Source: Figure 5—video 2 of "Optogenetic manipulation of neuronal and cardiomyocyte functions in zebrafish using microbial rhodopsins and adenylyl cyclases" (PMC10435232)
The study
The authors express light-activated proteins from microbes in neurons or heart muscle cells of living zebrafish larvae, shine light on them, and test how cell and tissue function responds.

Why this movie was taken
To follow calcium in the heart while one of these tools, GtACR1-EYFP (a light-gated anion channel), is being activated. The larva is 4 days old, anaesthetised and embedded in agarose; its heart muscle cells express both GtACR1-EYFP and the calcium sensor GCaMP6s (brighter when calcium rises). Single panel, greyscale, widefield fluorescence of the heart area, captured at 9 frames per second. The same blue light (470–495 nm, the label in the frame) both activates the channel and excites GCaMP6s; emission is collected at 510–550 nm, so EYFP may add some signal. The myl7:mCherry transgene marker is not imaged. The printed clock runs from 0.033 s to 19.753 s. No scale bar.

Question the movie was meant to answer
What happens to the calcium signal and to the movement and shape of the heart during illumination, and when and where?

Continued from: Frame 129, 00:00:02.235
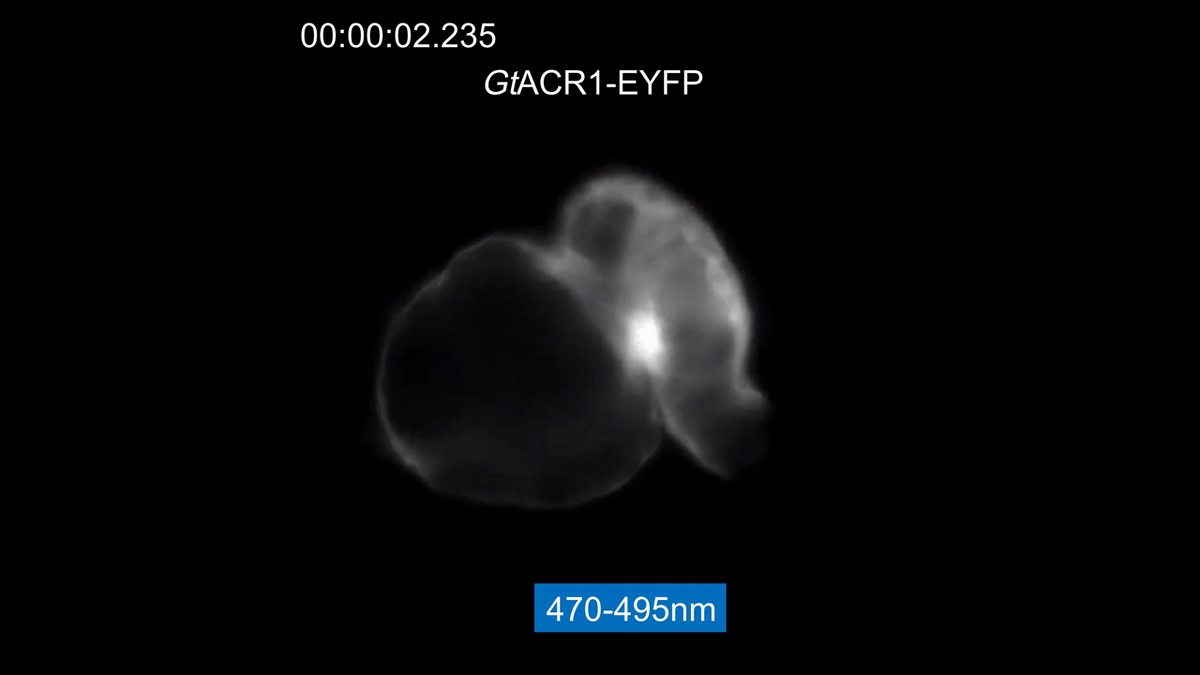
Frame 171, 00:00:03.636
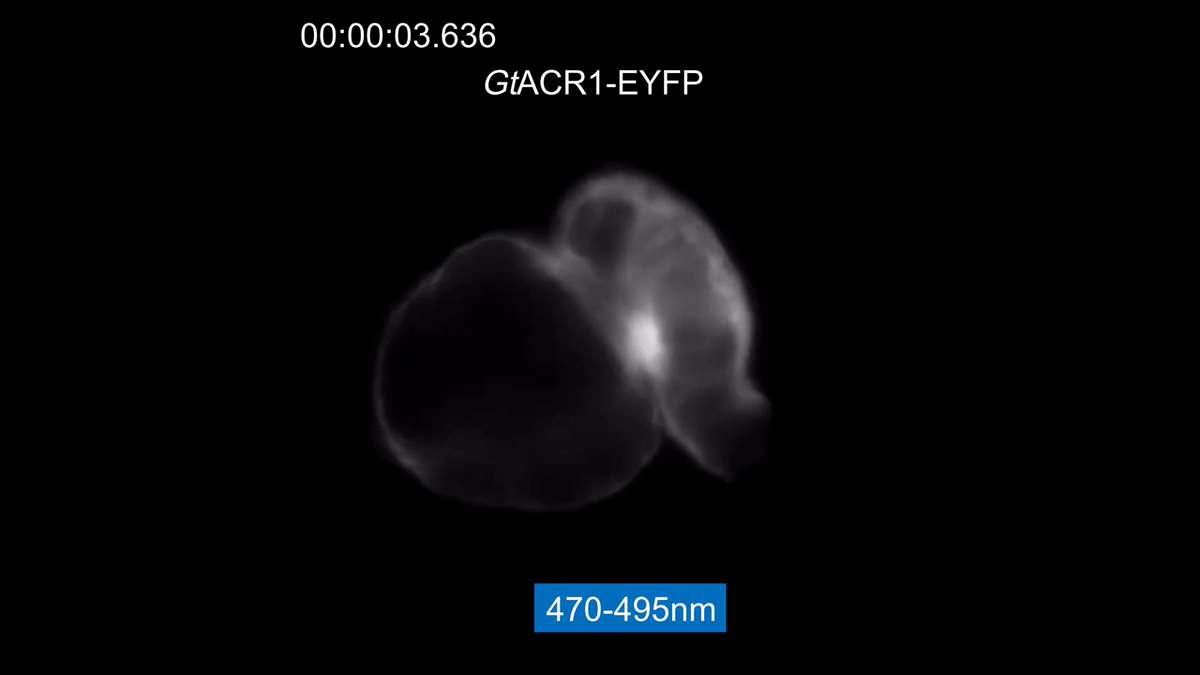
The heart remains arrested for another 1.4 s. No calcium wave enters the atrium or ventricle and neither chamber contracts, so the block persists throughout continued GtACR1 activation, well beyond the last action potential.

The ventricle loses about another fifth of its brightness. The column beside the atrium is now below saturation, its core dimming along with the outer wall and trabeculae. Sensor unbinding from the last beat should be nearly complete, so what remains is a slow fall in resting calcium, now that no beats replenish it, or bleaching of EYFP and GCaMP6s. In a related study with the same sensor and excitation, zebrafish hearts arrested by a different opsin dimmed to near invisibility and brightened again when beating resumed [PMC10435233], so a fade like this cannot be assigned to bleaching by default.

The atrium expands by less than 1%, while the ventricle holds its place and size; venous pressure is probably stretching slack atrial muscle. This gives no sign of contracture, so sustained depolarisation, if present, is not producing a visible rise in calcium or tone.

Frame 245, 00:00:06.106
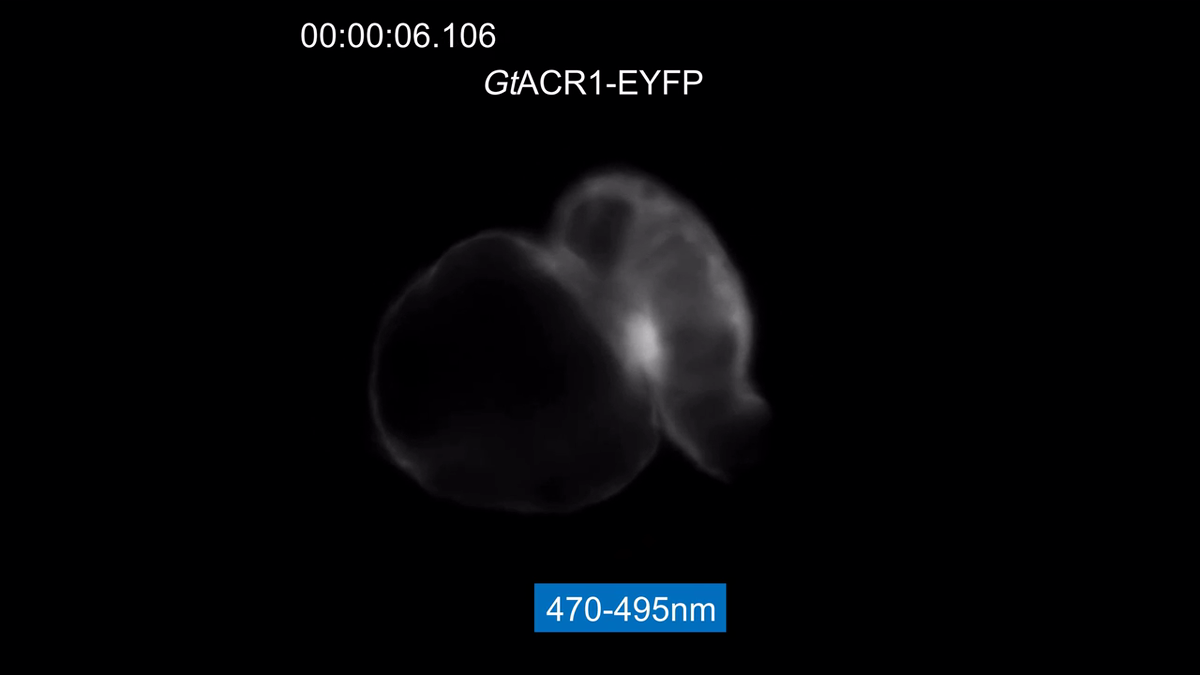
The heart remains arrested for another 2.5 s, with neither a calcium wave nor a contraction in either chamber. GtACR1 block therefore shows no escape beat after six seconds of light.

The ventricular wall, trabeculae and column beside the atrium fade together on one time course, the wall and trabeculae by about a fifth and the column by somewhat less. This fits a shared slow decline in resting calcium, bleaching of EYFP and GCaMP6s, or both; a single channel cannot separate them. It does exclude a local calcium store emptying or filling on its own.

The atrium stretches by about 1% in both directions. Its free wall creeps away from the ventricle by more than its edge beside the ventricle moves, so part of the shift is displacement but most is passive filling. The ventricle hardly changes shape. Both chambers remain slack, still with no sign of calcium overload or contracture.

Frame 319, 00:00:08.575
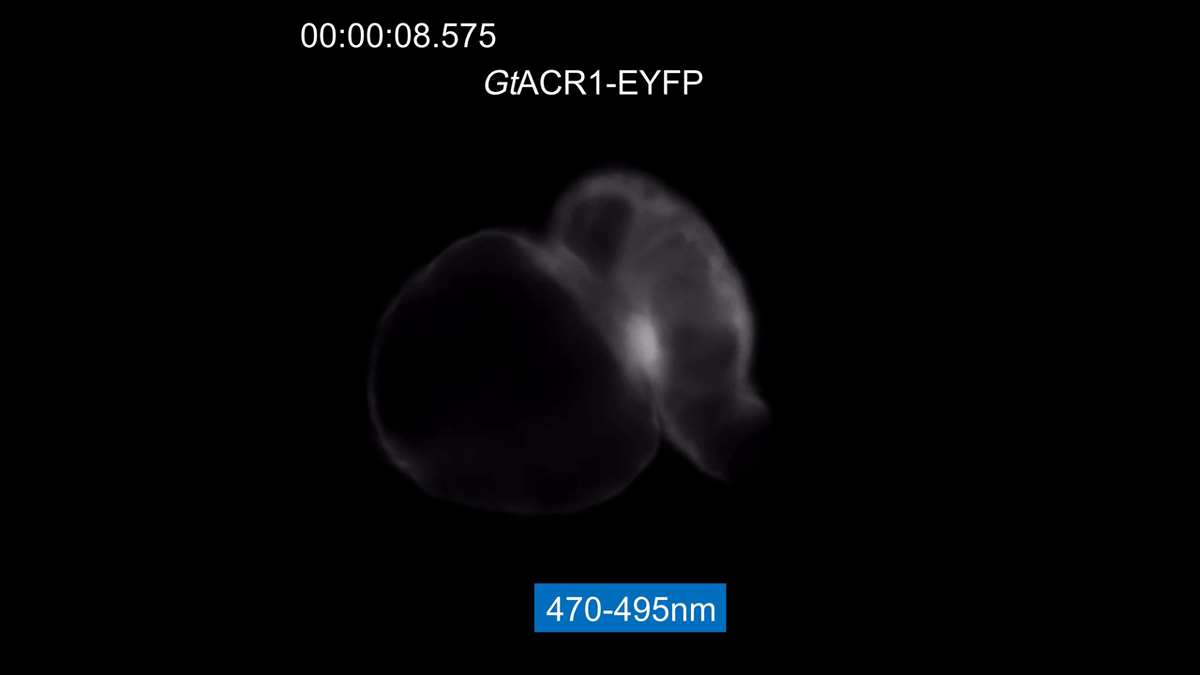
The heart stays arrested for another 2.5 s, so the block under GtACR1 has now outlasted roughly 20 missed beats at the usual larval rate. Neither chamber contracts, and no GCaMP6s rise interrupts the smooth decline. Because ventricular calcium signal took more than a second to fall after the last beat, even a brief escape beat should have left a visible bright tail.

The ventricular wall, trabeculae and column beside the atrium dim together by a further tenth to a sixth, more slowly than in the first seconds. Resting calcium may still be drifting down, or EYFP and GCaMP6s may be bleaching; nothing suggests that calcium is rising.

The atrium swells by just under 1%: its free wall and lower margin edge outward while its border beside the ventricle holds nearly still. That fits venous pressure stretching slack muscle better than displacement. The ventricle hardly changes shape, suggesting that little blood is passing onward without atrial contraction.

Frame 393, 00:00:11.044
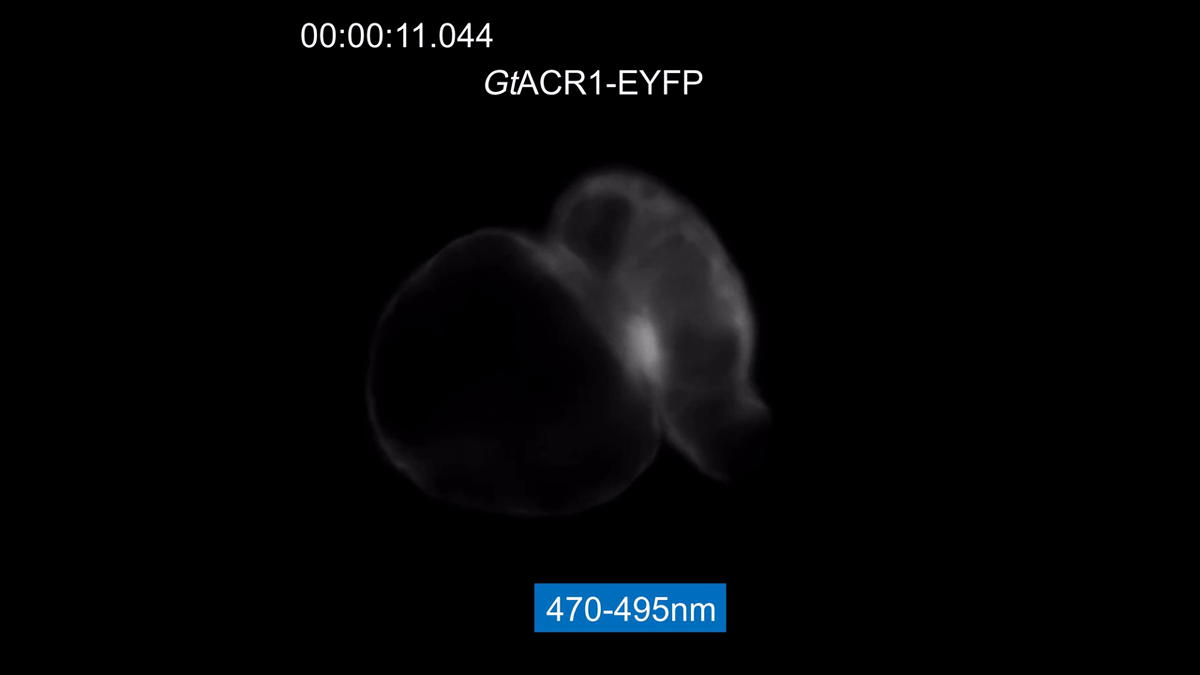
The heart remains arrested for another 2.5 s, with neither chamber contracting and no GCaMP6s rise to suggest an escape beat. In other cells GtACR1 current partly declines under continuous light [PMC6304430]; if it does so here, the remaining conductance is still enough to hold the block at 11 s.

The ventricular wall, trabeculae and column beside the atrium lose a further tenth or so together, whether through falling resting calcium, bleaching or both. Had the cells been loading with calcium, the signal should have begun to climb or the walls to tighten, as happens within several seconds in a companion heart driven by the cation channel KnChR under the same light. Neither is visible.

The atrium continues its very slow passive stretch, by about half a percent: its free wall, lower margin and lower edge beside the ventricle all move outward. Movement on opposite sides argues against drift. The ventricle keeps essentially the same shape, so the slack muscle shows no recovery of tone. Larvae this small get much of their oxygen by diffusion, so oxygen shortage is an unlikely reason for the continuing silence.

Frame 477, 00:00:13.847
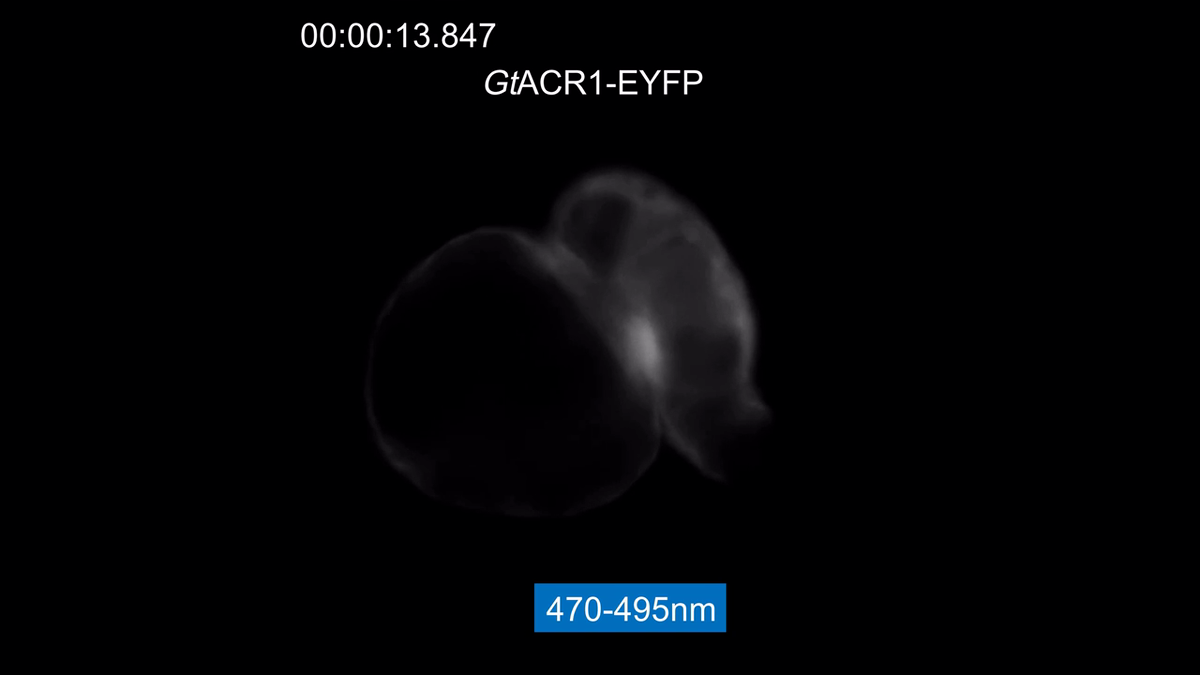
The heart remains arrested for another 2.8 s under GtACR1. Neither chamber contracts, and no GCaMP6s rise starts in the atrium or reaches the ventricle.

The atrium keeps stretching at about the same slow pace, roughly half a percent, mostly along its free wall, while its edge beside the ventricle holds still. Venous pressure therefore probably still slightly exceeds the elastic recoil of the slack wall, and blood continues to collect upstream of a ventricle that is not pumping. The ventricle keeps its shape, giving no sign of returning tone.

The ventricular wall, trabeculae and bright column dim together by a further eighth or so, which fits slowly falling resting calcium, bleaching or both. The atrial wall is now close to the detection limit, so a weak local calcium event there could be missed. A full atrial beat would still draw the outline inward, and it only creeps outward, so the evidence for atrial silence now rests more on the lack of contraction than on GCaMP6s.

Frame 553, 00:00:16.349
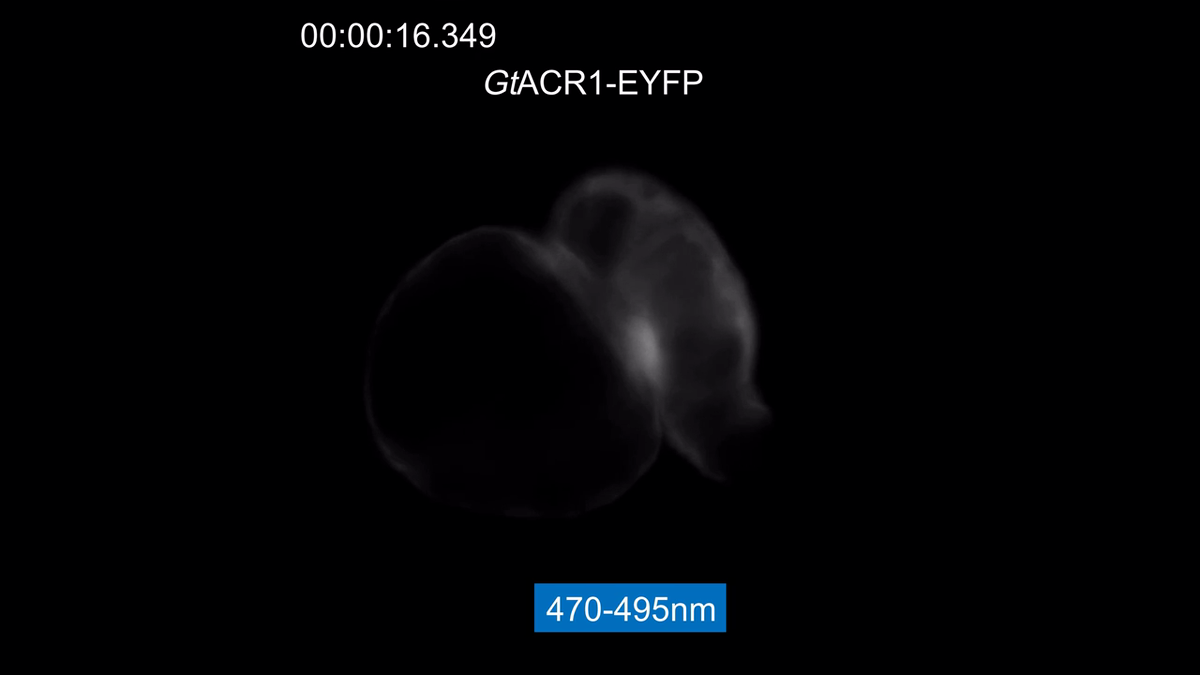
The heart remains arrested for another 2.5 s: neither chamber contracts, and no GCaMP6s rise interrupts the signal. The atrium still widens by about half a percent, so its filling has not yet come into balance with the recoil of the slack wall, while the ventricle keeps its shape. The ventricular wall, trabeculae and bright column dim together by roughly another tenth, again through bleaching, falling resting calcium or both.

The block could act at two levels. Pacemaker cells at the inflow are themselves cardiomyocytes, so they probably carry GtACR1 and may have stopped firing. Alternatively, they may still fire into atrial muscle that cannot respond. The absence of any spreading wave or atrial contraction fits both, and the inflow is too dim here to show a small local calcium event. The lack of contraction and the low signal give no hint of recovery or calcium overload while the light stays on.

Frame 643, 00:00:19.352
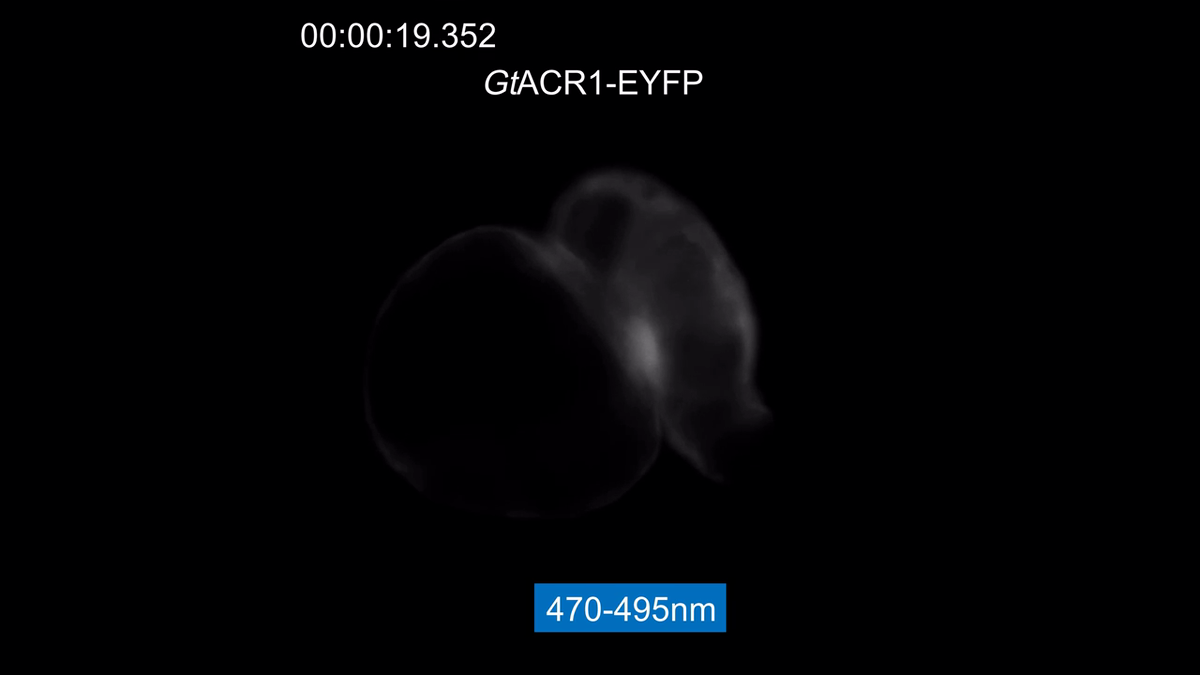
The heart remains arrested for another 3 s, close to the end of the record: neither chamber contracts, and no GCaMP6s rise appears. The atrium still creeps outward by about 0.3%, somewhat more slowly than before, so filling may be approaching balance with wall recoil but has not clearly stopped. The ventricle keeps its shape, and its wall, trabeculae and bright column dim together by another tenth or so.

Across the movie, the ventricle's high-calcium phase decays over the first seconds of light, and both chambers then stay relaxed, with the atrium distended, for more than 18 s. GtACR1 therefore probably stops the heart before calcium release, at the level of excitation, rather than leaving calcium cycling without contraction. Depolarisation block remains my favoured mechanism, since voltage recordings in GtACR1 zebrafish hearts show depolarisation under sustained light [PMC6304430], but calcium imaging cannot separate it from shunting. Because the light never goes off, this movie cannot show whether the arrest is reversible; in the companion heartbeat movie a GtACR1 heart stopped by a 0.1 s flash resumes beating about a second later.

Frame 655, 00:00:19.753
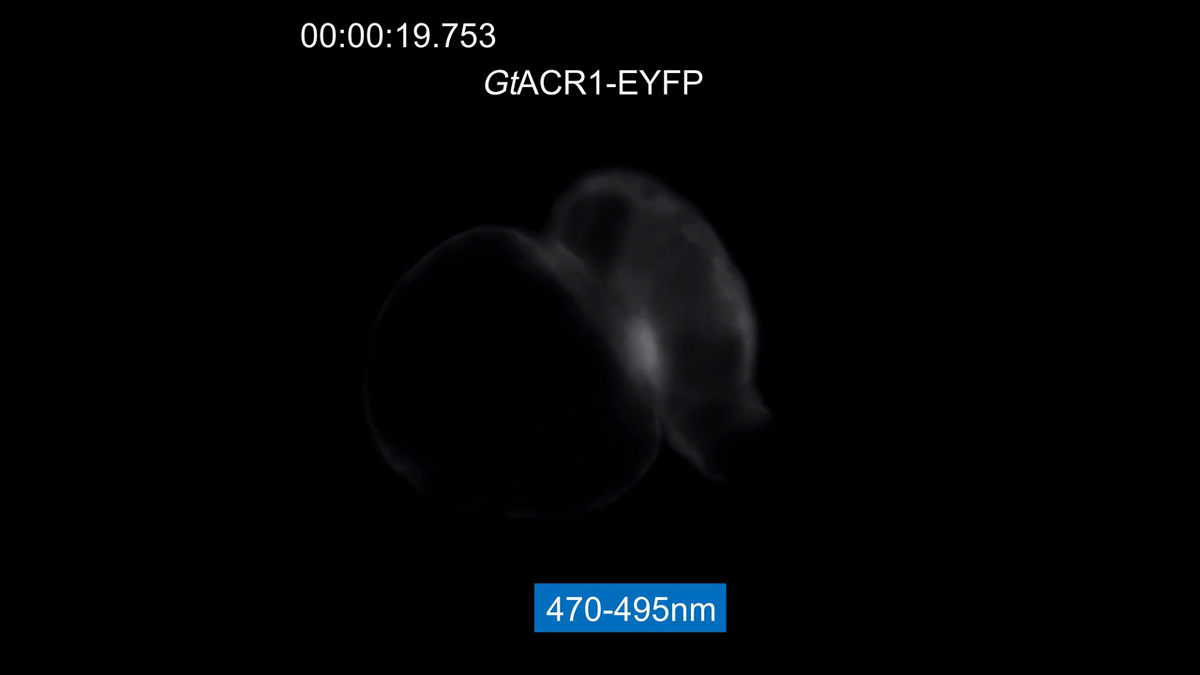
The heart ends the record still arrested. Over the last 0.4 s neither chamber contracts, no calcium wave appears, and the ventricular wall, trabeculae and bright column keep the same GCaMP6s pattern with no change beyond a continuing slight fade. The muscle therefore shows no sign of escaping the block, regaining tone or loading with calcium while the light stays on.

The opening calcium phase can be read in two ways. It may have been the last paced beat, or light onset may have depolarised the cells enough to trigger one action potential before excitation failed, as brief GtACR1 pulses can in zebrafish hearts [PMC6304430]. The ventricle was already saturated, and the atrium already small and dim, in the first image after the light came on, which favours a beat begun beforehand; with no excitation light there was nothing to see earlier. This movie has no GtACR1-negative heart. In a related study, however, zebrafish hearts arrested through other opsins resumed beating under the same 470–495 nm light [PMC10435233], so blue light alone is an unlikely cause of the arrest.

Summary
In the larval heart, a pacemaker at the inflow normally excites the atrium and then the ventricle, and each action potential brings calcium into the muscle and triggers contraction. In the first image after light onset (0.03 s) the ventricle is saturated with GCaMP6s signal while the probable atrium is small and already dim, so this beat probably began before the channel acted. The atrium fills over the next 0.1–0.2 s, and no further beat follows. Ventricular signal falls steeply over the first 2–3 s, probably as SERCA and sodium-calcium exchange clear calcium, with slow sensor unbinding delaying the readout. The later, slower fade, shared across the heart, may be a continuing fall in resting calcium, bleaching of GCaMP6s and EYFP, or both. A brief rotation of the whole heart near 1.17 s mostly reverses within about 0.25 s, without a calcium wave. From about 2 s the atrium stretches by a further 4%, slowing only near the end, and both chambers remain slack to 19.75 s. GtACR1 probably blocks excitation upstream of calcium release. Voltage recordings in other GtACR1 hearts favour depolarisation block [PMC6304430], but this movie cannot exclude silencing by shunting.

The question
During illumination the heart completes one calcium phase, then shows no calcium wave or contraction in either chamber for more than 18 s. The ventricle goes from bright and compact (0.033 s) through patchy decline (0.633 s) to dim and relaxed (2.235 s). The atrium widens by about a fifth between the first two images, thins, and then stays distended and slowly stretching to the end. The movie answers clearly that beating and calcium cycling stop together, within the first second of light, and that the heart stops relaxed, in line with the enlarged hearts reported for GtACR1 elsewhere [PMC10435233]. It answers only partly overall: saturation hides the early ventricular calcium course, possible bleaching obscures resting calcium, and there is no visible baseline before the light, channel-negative control or recovery period.

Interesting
1. The ventricle's last calcium signal takes over a second to fall, longer than a usual beat interval. Slow unbinding of the sensor, on the order of 1–5 per second at 20 °C [PMC5138832], and clipping may explain much of this. A prolonged final action potential is less likely, because sustained GtACR1 light shortened action potentials in zebrafish ventricle [PMC6304430]. Confidence is low to moderate. Voltage imaging, or a faster red calcium sensor at unsaturated exposure in channel-positive and channel-negative siblings, would separate these.

2. The arrested muscle shows neither a sustained calcium rise nor contracture, whereas a companion heart driven by the cation channel KnChR under the same light brightens and its atrium constricts within several seconds. If the GtACR1 heart is depolarised, calcium channels have probably inactivated while extrusion keeps up. I am confident about the missing contracture, moderately about calcium. Voltage recording and a ratiometric sensor would test this, with caffeine at the end to check remaining calcium stores; the ratio would also separate falling calcium from bleaching.

3. The atrium keeps stretching slowly to the end while the ventricle barely changes. Venous pressure may be slowly overcoming wall recoil, with the ventricle stiffer or receiving little blood. Confidence is moderate, because the change is a few percent and the edges fade. Tracking red blood cells and chamber volume during arrest, using light-sheet imaging and the mCherry marker, would test it.

